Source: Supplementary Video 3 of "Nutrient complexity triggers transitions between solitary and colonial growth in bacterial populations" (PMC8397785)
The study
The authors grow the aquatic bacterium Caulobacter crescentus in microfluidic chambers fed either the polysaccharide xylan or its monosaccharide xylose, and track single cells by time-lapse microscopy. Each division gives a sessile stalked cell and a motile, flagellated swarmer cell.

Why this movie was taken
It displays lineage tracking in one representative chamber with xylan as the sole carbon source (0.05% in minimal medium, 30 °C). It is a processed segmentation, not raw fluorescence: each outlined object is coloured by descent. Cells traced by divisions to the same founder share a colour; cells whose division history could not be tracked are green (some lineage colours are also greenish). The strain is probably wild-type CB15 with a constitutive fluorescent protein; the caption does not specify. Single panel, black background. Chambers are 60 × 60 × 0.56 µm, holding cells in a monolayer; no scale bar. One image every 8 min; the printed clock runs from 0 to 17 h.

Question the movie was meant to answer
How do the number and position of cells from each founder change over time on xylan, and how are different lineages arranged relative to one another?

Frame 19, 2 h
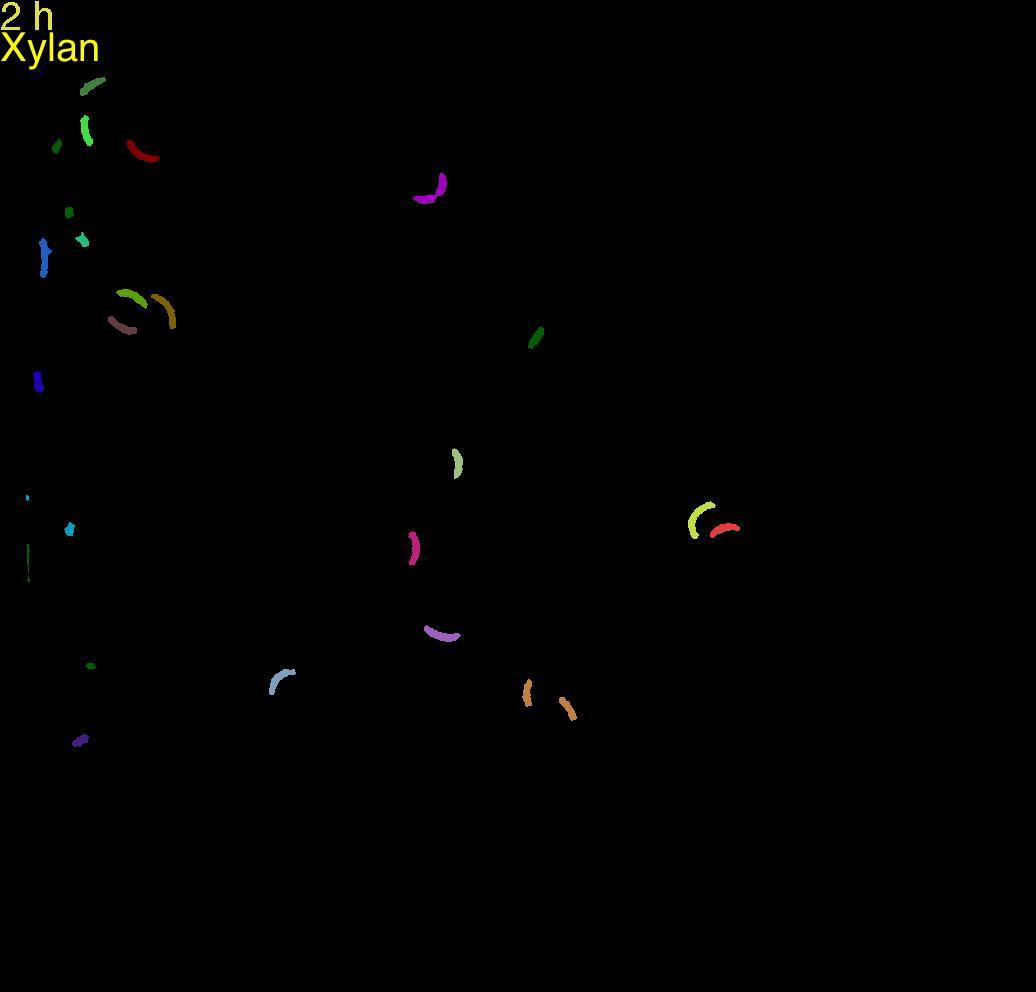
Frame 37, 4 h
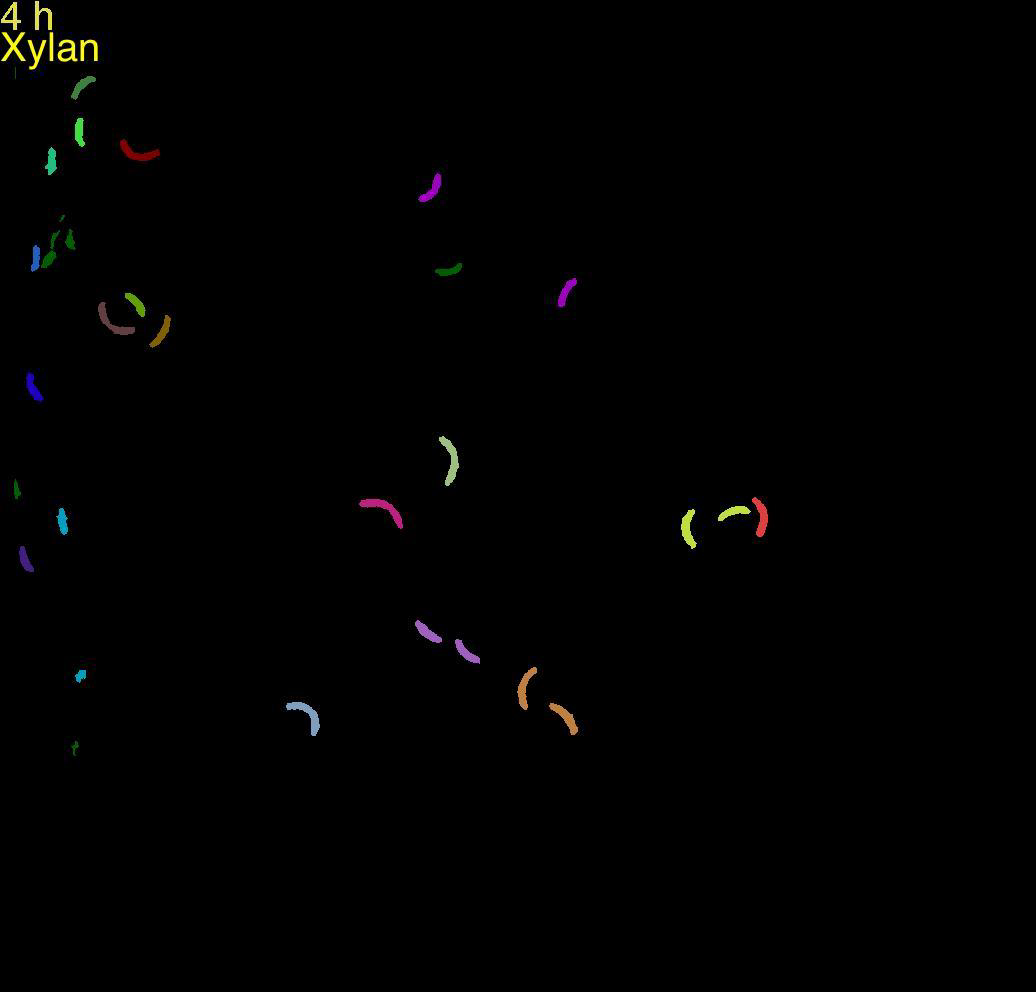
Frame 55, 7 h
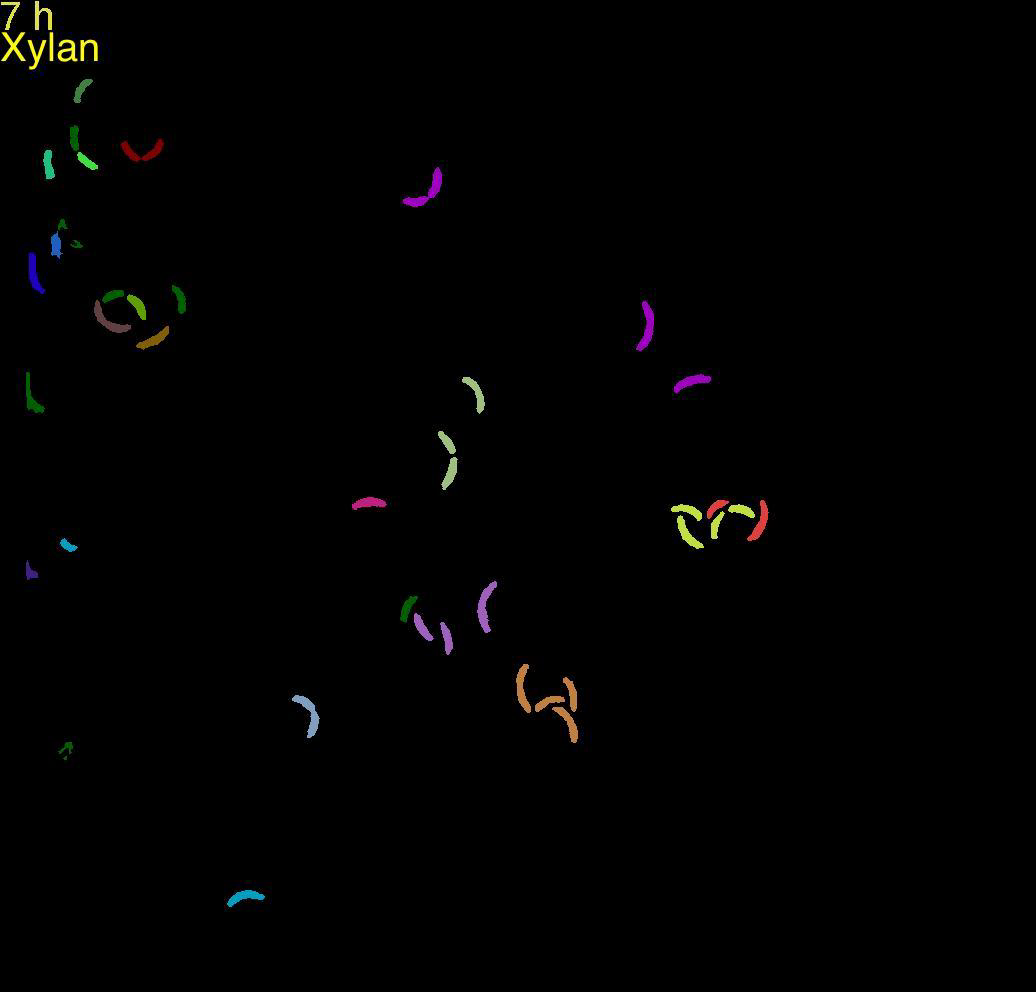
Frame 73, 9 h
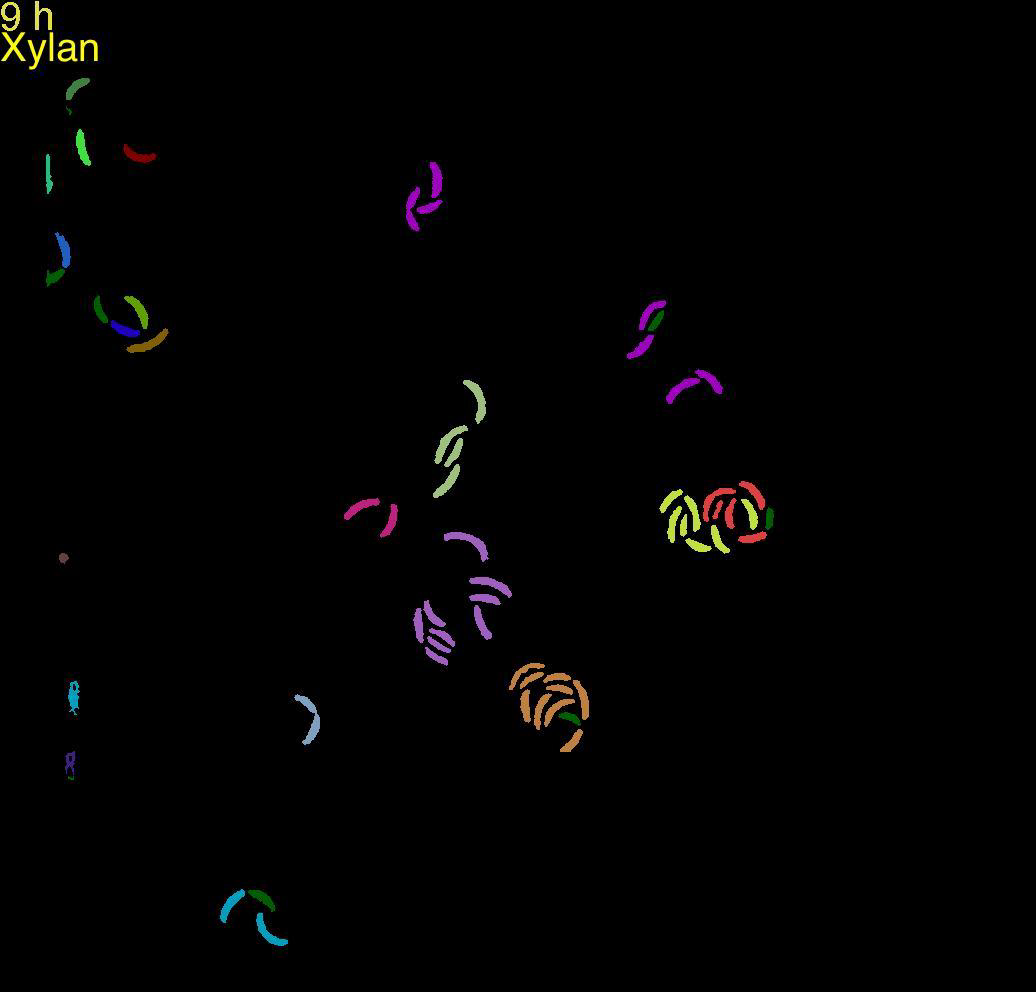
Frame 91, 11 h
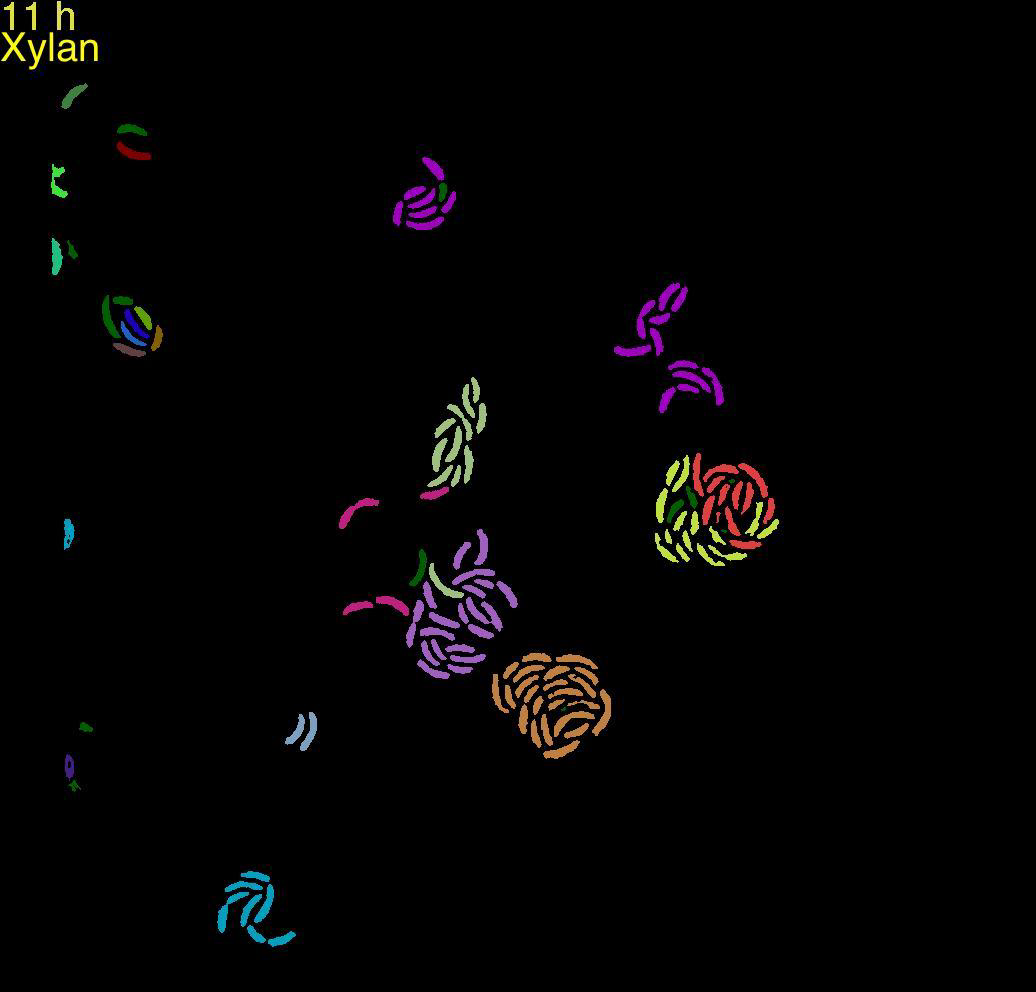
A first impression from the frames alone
Daughter retention seems to switch on in order, from the chamber interior toward the sparse side. Seen: lasting retention starts at different times in different families. The lower central founder keeps both daughters by about frame 12, and the far-side and neighbouring central founders by about 24-37. The pale family follows by about 47, the uppermost founder by about 59, the lone central cell by about 71, and the lower isolated founder by about 87-91. The cluster nearest the sparse side gains cells only around 87-117. Families nearer the sparse side mostly switch later, and families that have switched rarely revert. The lowest group, retaining by about 63-67, is an exception. Inference: this could be a spreading front of xylan products or another secreted factor, or an inward-to-outward gradient of flow that removes swarmers. The notes describe switching in one family but not a spatial order. With about ten families, chance could produce it.

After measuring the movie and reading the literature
Daughters tend to stay sooner deeper inside
In one xylan-fed chamber, Caulobacter families farther from the apparent opening mostly began keeping their newborn cells earlier than families nearer to it (30 of 36 family pairs in that order), but only four of nine families clearly changed from losing to keeping and one family is a plain exception.

The movie asks how Caulobacter families spread on xylan. The first reader proposed that daughters begin to stay in order, interior first. I re-counted cells in fixed neighbourhoods, ignoring lineage colours, some of which jump between cells.

The limits come first. No test of cause is possible with these files, and time cannot be separated from total cell number. Only one chamber was fully measured. Of nine interior families, four clearly lose daughters and later keep them (pale, upper magenta, grey, crimson). One is ambiguous. Four never show a scored loss, so their onset is just a first division or arrival.

Within those limits there is an order. By distance from the apparent opening, 30 of 36 family pairs begin keeping cells deeper-first and 6 are reversed (rho -0.85, descriptive because the idea came from this movie). Pale and upper magenta change near frames 47-56, grey and crimson near 85-100. The near-edge group shows no net gain over its first two windows, then a partial gain. The lower cyan family is a real exception: it keeps daughters from its first scored division while two deeper families still lose theirs.

Crowding alone does not explain it: the near-edge group starts with three neighbours and gains nothing early, while brown keeps a daughter when alone. Growth is not excluded. In pale and upper magenta, division intervals shorten just before daughters stay, although the near-edge group divides every 11-14 frames in mid-movie with little gain.

Elsewhere, Video 11 is the same chamber. In Video 13 one deep family precedes both shallower ones. Video 1 has a single interior founder, which builds a colony while edge cells do not; it cannot show an order. In the one xylose chamber numbers rise a little without a colony, but its open side is uncertain.

The best account, at about 45%, is a condition made by the cells and reset at the opening. Escape near the mouth and growth state remain live rivals. A free-diffusion front would take seconds, not hours, and xylose as the signal has the wrong sign because it disperses colonies.

The nearest opened work is the source paper, which excludes solitary cells 'usually located at the chamber edge' but does not analyse depth in the passages read. Related chamber work models product loss at the opening. What is left as new is the depth order of daughter retention. Supplementary Fig. 3, with more xylan lineage trees, was read only as a caption, because the call limit was reached.

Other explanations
1. Easier escape at the mouth, with or without flow (about 25%). For: near-zero gain at the edge. Against: 4 of 9 interior families change with time, and some lost daughters resettle inside (one crimson and one pale daughter near purple at 76-80). Nutrients enter by diffusion. Not testable without altered flow.

2. Growth state or an adaptation clock (about 15%). Retention begins as division intervals shorten. For: pale and upper magenta. Against: olive divides every 11-14 frames with little gain, and red/yellow keeps daughters at intervals of 21 and 16. Not excluded.

3. Chance, tracking or choice of regions (about 10%). One fully measured chamber, regions chosen by eye, few divisions per window; lineage colours jump between cells and were ignored.

4. Local crowding alone (about 5%). Against: olive (3 neighbours, no early gain) and brown (kept when alone), plus Video 1. Neighbours may still help.

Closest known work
NEAREST OPENED: PMC8397785 (the source): same movie; growth against cell number and solitary edge cells noted. Left as new: the order with depth of when daughters begin to stay, seen in one chamber and echoed in one more.

PMC10119383 (passages opened): alginate degraders in similar chambers; a model in which products and enzymes are lost at the opening. Same: opening as a sink. Differs: growth, not daughter retention; other species.

PMC11493405 (passages opened): Vibrio in similar chambers; breakdown products cause dispersal. Same: products control staying. Differs: opposite sign, and no depth order in the passages read.

PMC6624017 (abstract only): self-made glucose gradients in yeast monolayers. PMC6581867 (abstract only): Caulobacter pili in surface colonisation under flow.

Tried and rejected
Lineage colour as identity was dropped (colours jump). The first registration of Video 11 timed out; the lighter run showed it is the same chamber, removing a replicate. Its last frame matched poorly (0.32), as expected if it runs past the main movie. Division scoring in groups above five cells was dropped as divisions overlap. Fragmentary, out-of-focus edge objects were not used for onset. Video 1's edge count is unreliable: merged cells and a shifting crop. The xylose chamber (Video 2) is a weak control: one chamber, open side uncertain, 5 objects at frame 1 and 8 at frame 120, so some net gain without a colony. Earlier wording that growth is not the difference was withdrawn: it rested on one mother against one, and other families disagree. A freely diffusing front was rejected on time scale.

